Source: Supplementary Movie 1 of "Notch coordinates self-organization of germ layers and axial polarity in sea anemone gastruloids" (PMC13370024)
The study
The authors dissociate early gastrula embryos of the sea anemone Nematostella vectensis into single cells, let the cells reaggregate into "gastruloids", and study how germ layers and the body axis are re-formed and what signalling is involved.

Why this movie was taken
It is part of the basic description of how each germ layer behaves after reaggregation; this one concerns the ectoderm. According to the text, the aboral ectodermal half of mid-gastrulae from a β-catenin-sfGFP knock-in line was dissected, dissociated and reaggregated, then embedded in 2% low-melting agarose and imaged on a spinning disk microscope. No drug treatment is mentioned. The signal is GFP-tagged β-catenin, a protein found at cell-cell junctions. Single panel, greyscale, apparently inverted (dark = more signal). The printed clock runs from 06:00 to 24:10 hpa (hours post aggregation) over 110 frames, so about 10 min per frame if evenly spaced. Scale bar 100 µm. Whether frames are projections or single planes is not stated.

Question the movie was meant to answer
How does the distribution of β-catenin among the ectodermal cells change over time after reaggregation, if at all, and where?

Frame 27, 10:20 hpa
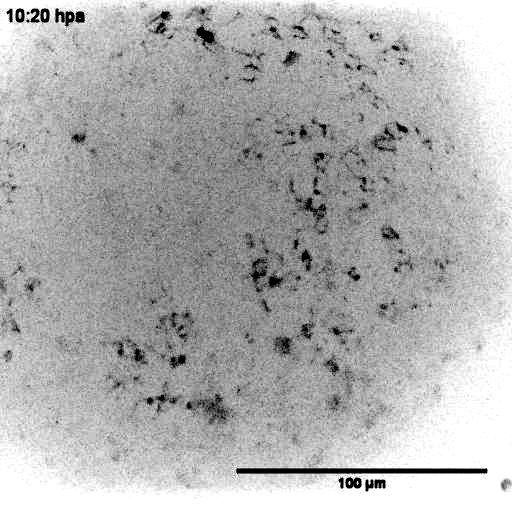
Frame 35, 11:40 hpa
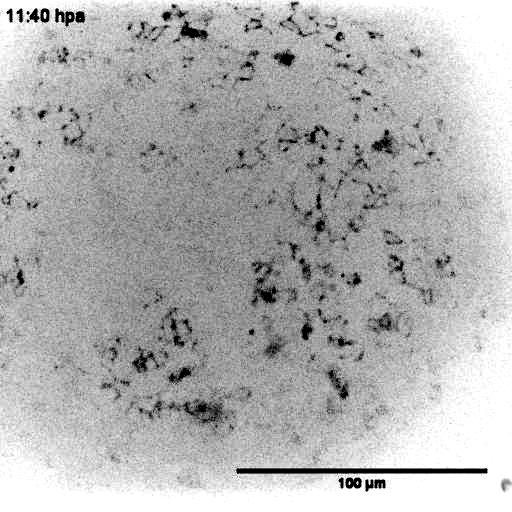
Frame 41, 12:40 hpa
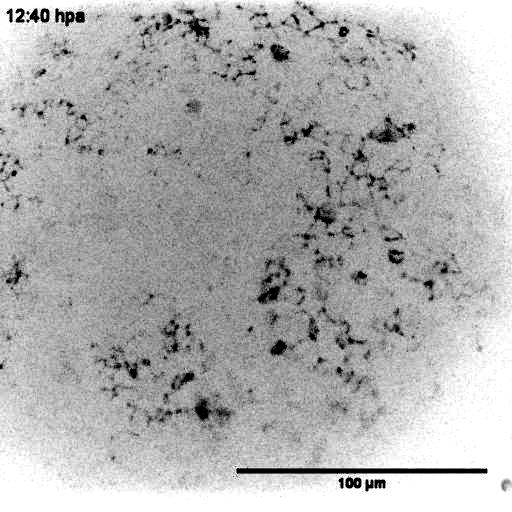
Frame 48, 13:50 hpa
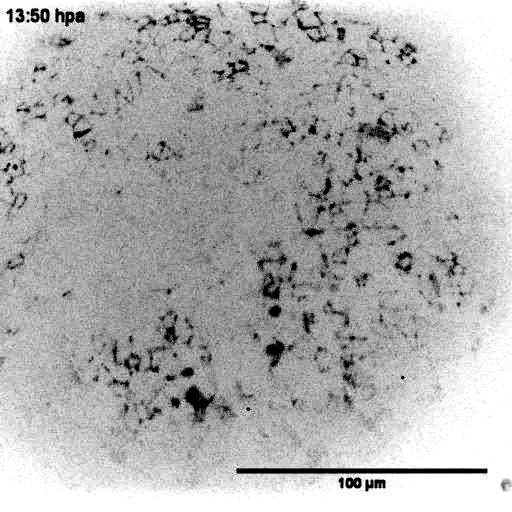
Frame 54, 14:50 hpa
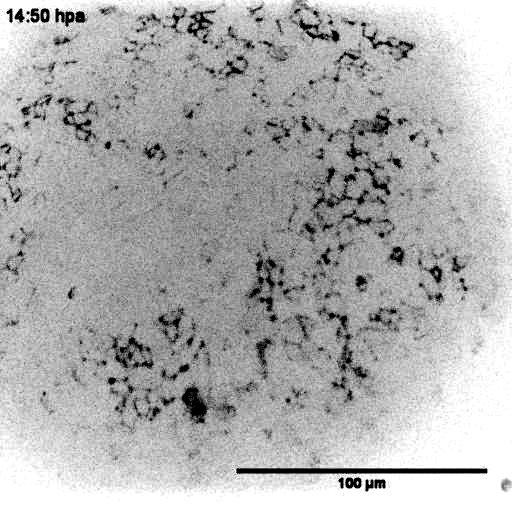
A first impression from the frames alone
A solitary stellate β-catenin focus holds its place for about 13–15 h while networks form and break around it. Seen: a compact focus about 6–8 µm wide can be followed in nearly every close-up from about 09:00–10:00 hpa to 24:10, shifting only a few micrometres. It often has short arms, and in later frames it is clearly star-shaped. The pale zone around it never fills with outlines, although chains form on several sides. The notes follow clusters that open, collapse or merge and do not mention this one, which seems to do none of these. Inference: it could be one highly constricted apex, such as a differentiating sensory or secretory cell or a cnidocyte precursor. It could also be the centre of a multicellular rosette whose outer borders lie out of plane. A stable site among rapidly changing contacts is unexpected if every cell is equivalent. The pale zone could come from large, weakly labelled neighbours or from local surface relief.

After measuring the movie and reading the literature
One cell-contact spot stays alone, then opens
In one reassembling ball of sea anemone skin cells, one of 30 followed spots of cell-contact protein stayed bright, in place and alone in a nearly bare ring for about 13 to 15 hours, and slowly opened from one dot into about three while contact networks filled the surface around the ring.

What cannot be answered comes first. This is one spot in one aggregate. The paper's other two movies have no beta-catenin channel, and there is no membrane marker or z-stack. What kind of cell or cells make the spot, and why it remains alone, is therefore untested.

The observation holds. The spot can be followed in every frame from about frame 15 (08:20 hpa) to the end; earlier its identity is lost. Of 30 distinct tracks started at 10:50 hpa, it alone stayed bright, nearly fixed and isolated. It had the highest minimum brightness and the greatest self-similarity over four hours, and its net shift was 0.8 µm against a median of about 7 µm. These cut-offs were chosen after seeing the spot. No random decoy track was both as continuous and as isolated.

The pale ring is real but not perfectly empty. From about 5 to 10 µm out, 0.1-2.2% of pixels carry signal until frame 100, and up to 3.9% in the last ten frames, while farther out the network mostly fills 12-17%. Bare places are common: in a ranking of all clusters the spot is only third to sixth most isolated.

One part of the description fails. The spot does open. For about nine hours it is mainly one dot; it ends as about three, with about twice the area. Scaling the threshold to its own peak gives the same answer. Its gain in brightness and its final dot number, however, are ordinary for this aggregate.

The likeliest reading is a tiny islet of a few ectodermal cells whose contacts slowly open out, at about 55%. Lasting identity, opening and vertex-like spacing support this; the spacing is weak evidence because that distance is common everywhere. A single cell with a narrow apex among large, weakly labelled neighbours remains possible at about 22%. Missing contacts across the ring do not count against it: when I added artificial lines, my test failed to see faint ones and barely saw those near junction strength. Surface relief also remains possible, since the background shows no clear dip but the depth is unknown. Debris is unlikely.

The paper says that epithelium begins as islands of a few cells that expand. Its figure of this aggregate enlarges another area, and the other figures and supplements opened do not discuss such a spot. What is left as new is small: one seed that remained apart for 13 to 15 hours. Two earlier papers on sea anemone aggregates could not be read. A z-stack with a membrane marker, in several aggregates, would decide it.

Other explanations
1. One specialised narrow-apex cell (sensory, gland or cnidocyte precursor) or a vertex among large, weakly labelled neighbours, about 22%. For: one compact dot with short arms for about nine hours. Against: it ends as about three dots over 9-10 µm. Not excluded by missing spokes: in the injection control, four radial lines of 10 or 20 grey levels changed the angular SD only from 5.9 to 5.6-6.2, and lines of 40 only to 6.9-8.8. Weak contacts across the ring would be missed.

2. Relief or focus hides outlines in the ring, about 18%; it may coexist with 1 or with the islet. Diffuse background in the ring falls 116 to 67, like nearby places (below 113 to 74; right 100 to 68). This gives no support for a deep dimple but cannot exclude a few micrometres of relief; projection or single plane is not stated.

3. Debris or autofluorescence, about 3%: against it, change of shape and gain of dots. The brightness gain is no evidence, being ordinary.

4. Unrelated spots in succession from frame 16 on, about 1%; unresolved before.

5. Camera or display artefact, about 1%: it drifts and deforms.

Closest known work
Nearest: PMC13370024 (the source, opened). Same movie; reports islands of a few cells that expand. Left as new: one measured spot that stays isolated and in place for 13-15 h and opens to about three dots without joining.

PMC6067901 (passages opened): beta-catenin and Par proteins at Nematostella ectodermal junctions, and apically constricted cells that detach when Par-3 is disturbed. Differs: perturbed intact embryos, cells leave.

PMC9910423 (passages opened): knock-in lines with cadherin 1 at junctions; no reaggregates in those passages.

PMC4300403 (passages opened): apical organ as columnar cells; no marker here to link it.

PMC8380372 (passages opened): sponge dissociation and reaggregation; nothing on a persistent isolated spot in those passages.

PMC12358849 (search opening only): actin order in Hydra aggregates. Kirillova 2018 and the 2019 cadherin switch paper did not come up and were not read, so novelty is only against what was reachable.

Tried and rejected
Tracking back to 06:00: identity lost before about frame 15. Spokes across the ring: none convincing, but the injection control shows the test cannot see lines of 10-20 grey levels and barely those of 40, so the result is withdrawn as evidence. Rising brightness as a sign of active growth: dropped, 1.55x is within the range of the others. Dot increase as a threshold effect: rejected with peak-scaled thresholds. Background dip as a sign of relief: not distinctive. Neighbours driven outward: some end further out, some do not, and some tracks change target, so not claimed. Uniqueness of bare surroundings: other clusters are as bare or barer. Correction to my first draft: the ring fractions were misquoted and are now read directly from a check.

